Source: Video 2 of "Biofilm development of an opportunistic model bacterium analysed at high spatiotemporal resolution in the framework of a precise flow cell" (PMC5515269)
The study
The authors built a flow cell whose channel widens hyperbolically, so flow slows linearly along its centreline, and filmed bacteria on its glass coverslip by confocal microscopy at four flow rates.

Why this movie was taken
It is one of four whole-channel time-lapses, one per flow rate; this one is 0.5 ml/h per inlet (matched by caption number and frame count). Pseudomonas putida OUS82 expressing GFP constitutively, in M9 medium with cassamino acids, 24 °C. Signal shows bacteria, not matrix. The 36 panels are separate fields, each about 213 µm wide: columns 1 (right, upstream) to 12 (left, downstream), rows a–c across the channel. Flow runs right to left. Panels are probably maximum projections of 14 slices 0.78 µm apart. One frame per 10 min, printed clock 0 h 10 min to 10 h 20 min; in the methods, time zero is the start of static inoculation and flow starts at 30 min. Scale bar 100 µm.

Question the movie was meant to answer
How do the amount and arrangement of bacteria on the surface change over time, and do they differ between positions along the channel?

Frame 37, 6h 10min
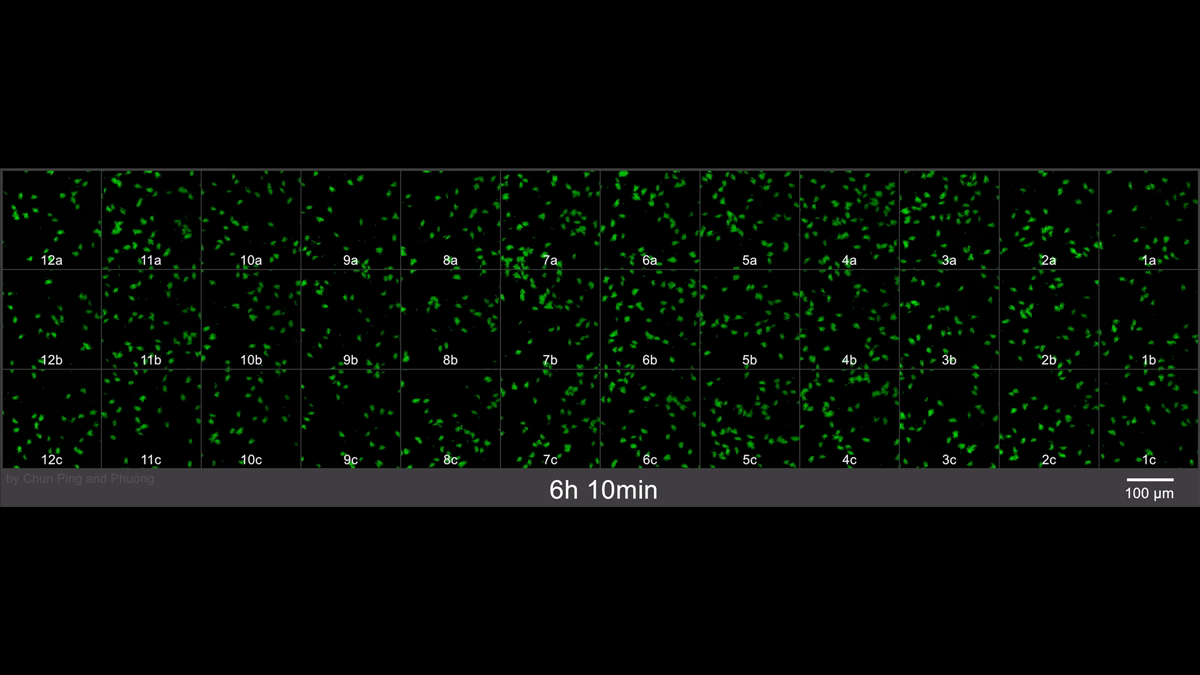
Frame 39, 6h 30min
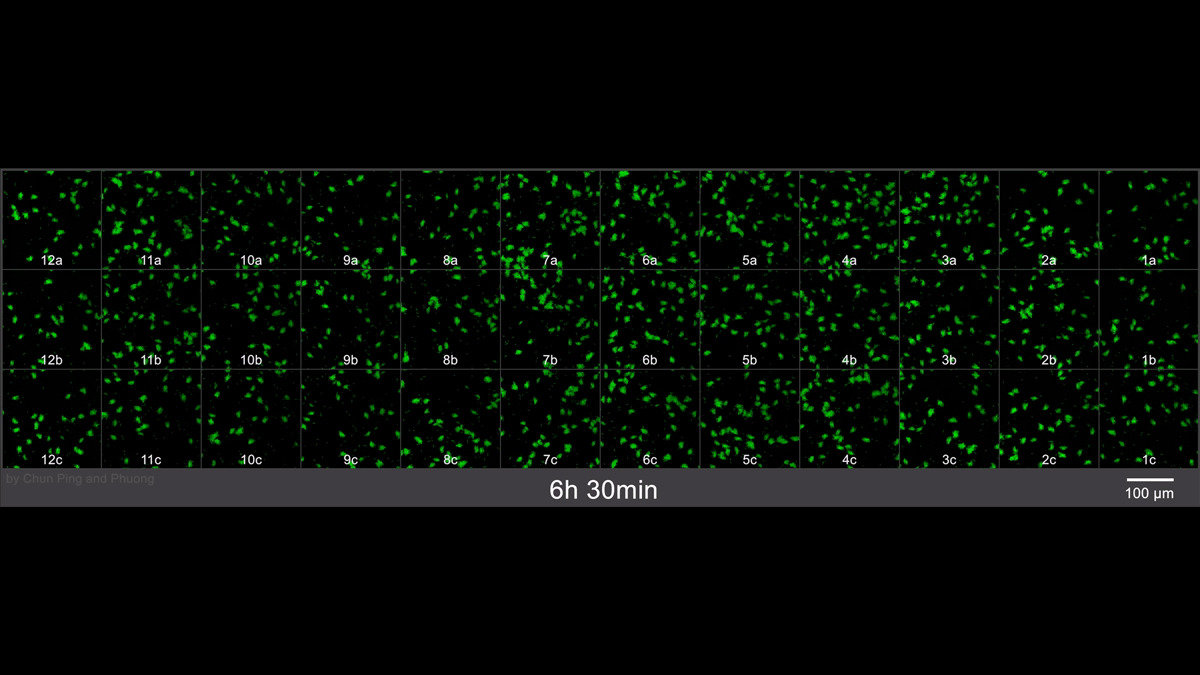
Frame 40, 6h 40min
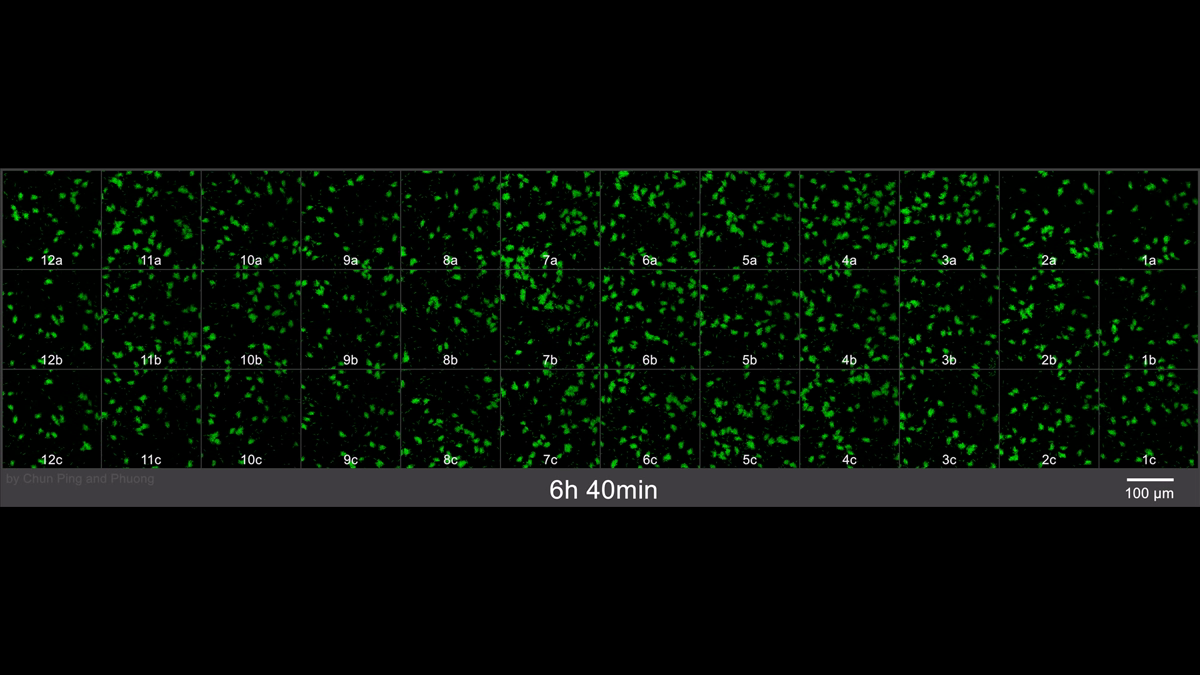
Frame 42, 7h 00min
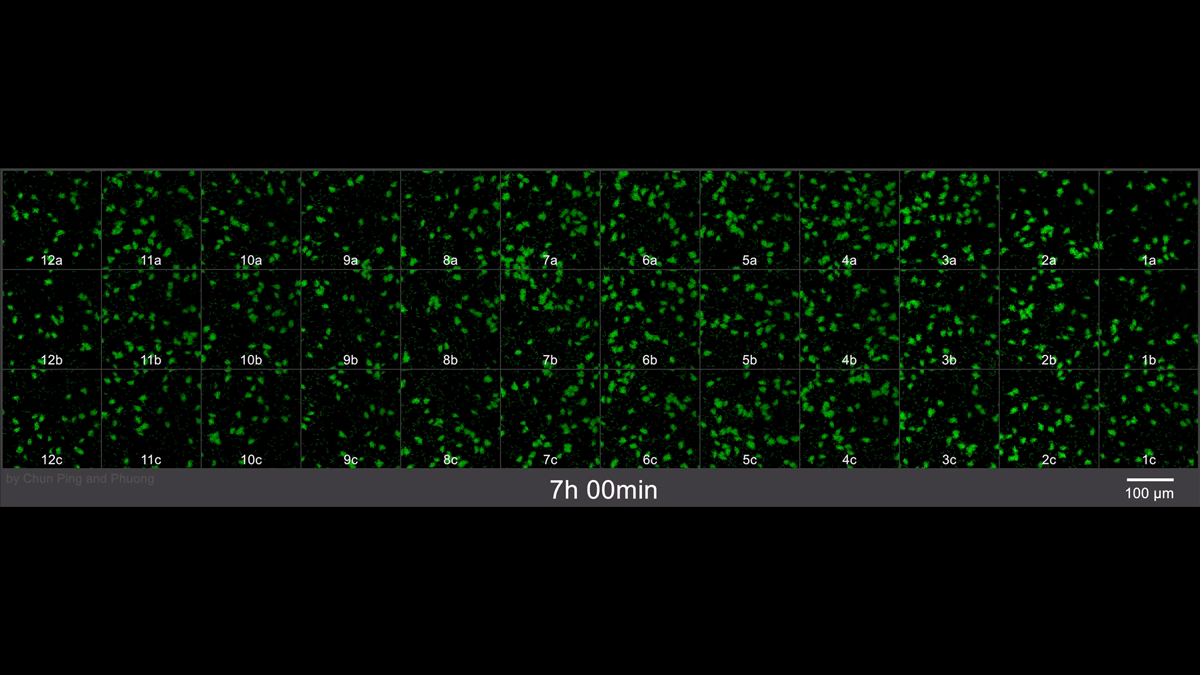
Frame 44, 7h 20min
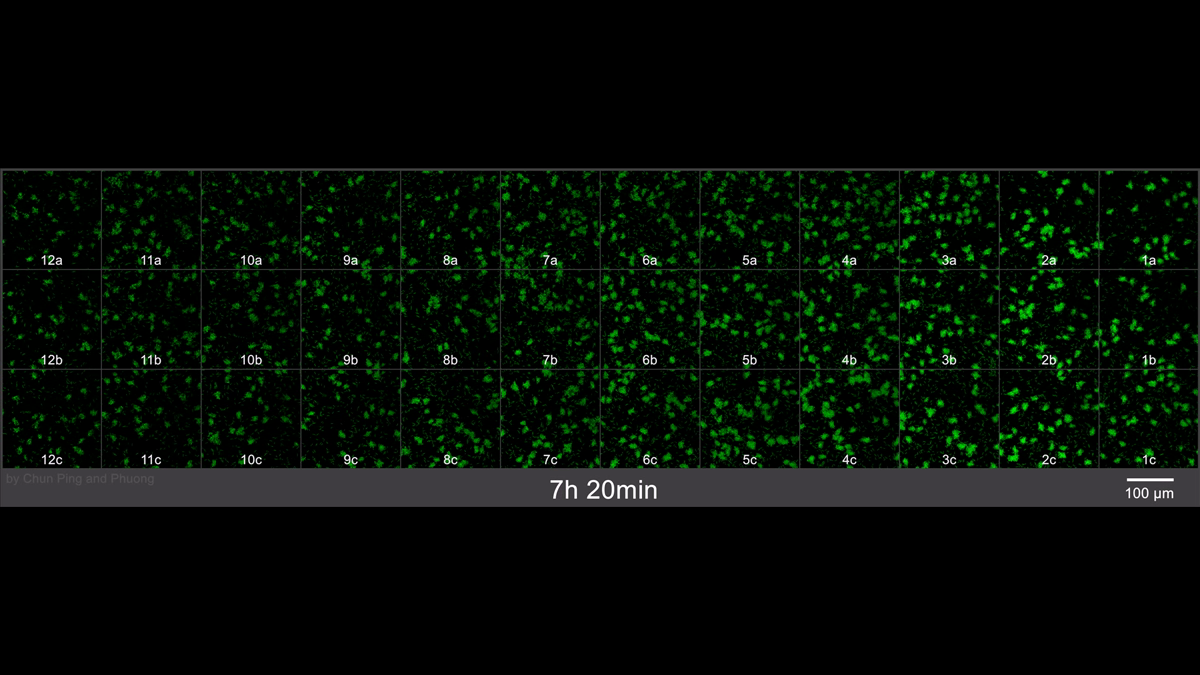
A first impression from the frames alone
Single cells settle between intact microcolonies, together along the whole channel, before any microcolony opens. Seen: the glass between families stays nearly empty for about six hours, then fills with separate rods from 6h 20min while microcolonies stay compact. By the earlier counts they roughly double per frame at first, and most keep their sites. The onset has no clear upstream-downstream order, whereas later opening is strongly ordered. Known: in P. putida IsoF, cells leave small microcolonies and re-attach between them (PMC4309448). Inference: a switch tied to colony age or size, or to divisions since founding, rather than to medium exhausted along the channel. Arrival from upstream of column 1 is not excluded.

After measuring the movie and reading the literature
Loose bacteria settle between colonies before dispersal
In one run, single bacteria began sticking to the bare glass in all 36 filmed fields within about ten to twenty minutes, 20 to 60 minutes before the colonies there began to shrink, but they landed at near-random distances from the colonies, so the movie cannot show where they came from.

First, what is missing. Frames 10 min apart cannot show a cell leaving a colony, and the inlet arms were not imaged. The source of the cells and any switch that releases them are untested.

What is seen is clear. For six hours founders grow into compact colonies on nearly bare glass. Then single cells appear: 8 per panel at frame 37, 13 at 38, 48 at 39, 96 at 40, 203 at 43. A 3.7-fold rise in ten minutes is not division at about 60 min per doubling, so cells arrive, at a roughly steady rate. About 90% keep their site into the next frame, against 2-8% by chance. Colony cover still grows. The rise starts at frame 39 in 33 of 36 panels and frame 40 in 3, and precedes the cover peak by 2-6 frames in 36 of 36.

The contrast with ordered opening holds: cover peaks at frame 41 at column 12 and 45 at column 1. Strict synchrony does not follow. A scan takes 8 min 12 s, downstream columns are slightly ahead at frame 38, and bulk fluid crosses the channel in about a minute (velocities), so a shower from upstream would look the same. Onset is at neither a fixed age nor a fixed cover across flow rates.

Landing sites are near random relative to colonies at frames 39-41; the test would have detected a 25% share settling close by. At frame 38 it is weak. Within columns, fuller panels do not receive more, though fuller columns do. Near the inlet row c has twice the singles of row a at similar cover, a difference gone downstream, which hints at unequal inlets; yet density peaks mid-channel, which inlet supply alone does not predict.

The long lead is not general. Two or more frames: 19 of 36 panels at 4.0 ml/h, 5 of 36 at 1.5, unreadable at 0.1.

The source paper reports the core: single bacteria detach from growing clusters and newly attached cells grow, and Video 8b plots it at 7a for this flow rate, cluster number rising from about 58 to 280 between 6h00 and 7h00. Figures 1-6 do not show settling by position at this flow rate; Videos 5, 6, 7, 8a, 9 and 11 were not opened. Re-attachment between microcolonies is known in P. putida IsoF. What remains is the channel-wide onset and near-random landing, in one run.

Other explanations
(1) Internal switch tied to colony age or size, the reader's inference. For: near-simultaneous onset against ordered opening. Against: at about 0.2-0.5 mm/s mid-depth (Fig 1d) bulk fluid crosses the 11 mm in about a minute or less, so an upstream burst would also look synchronous; most panels start at f39 here, f45-46 at 1.5 and f48 at 4.0 ml/h, at mean cover about 0.17, 0.25 and 0.3, so neither fixed age nor fixed cover; a count of divisions or cells per colony was not tested. About 0.2. (2) Burst from inlet arms or tubing. For: column 1 starts within a frame of the rest; in columns 1-4 at f40 rows a, b, c hold 48, 88, 110 per panel, with cover 0.170, 0.146, 0.158, and the difference is gone at columns 9-12 (84, 78, 85). Against: density highest mid-channel; a row difference could have other causes; not imaged. About 0.35, overlapping with the best explanation. (3) Crawling from adjacent colonies. Against: near-random distances f39-41 and fixed sites. For: a faint near-colony excess at f38 (1.13 within 8 um), not distinguishable from zero. About 0.1. (4) Display, focus or bleaching artefact: two thresholds agree, sites persist, founders are counted. Under 0.03.

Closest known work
Nearest outside paper opened: PMC4309448 (passages). P. putida IsoF cells leave small microcolonies from about 12 h and are washed away or re-attach in the void spaces, before later collapse. Same sequence; differs in strain, AHL reporter evidence, gradual stochastic escape, no channel-scale timing. PMC5515269 (source, opened): same event in words and plotted at one position. PMC3856045 and PMC5741744: search abstracts only (detachment from Pseudomonas biofilms under flow; starvation dispersal in P. putida). Left as new: onset within two frames in 36 of 36 panels against a 40 min ordered peak, and near-random landing sites, in one run.

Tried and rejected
Association with nearby colonies: none at f39-41, weakly tested at f38; no downstream shadows. Arrival set by flow speed: rank correlation with velocity -0.26, -0.01, 0.06. Steady downstream accumulation: absent. Sustained doubling: not seen. Fixed 50-per-panel threshold failed at 0.1 ml/h, baseline excess was also too noisy there. Searches on release and recolonisation gave nothing closer.

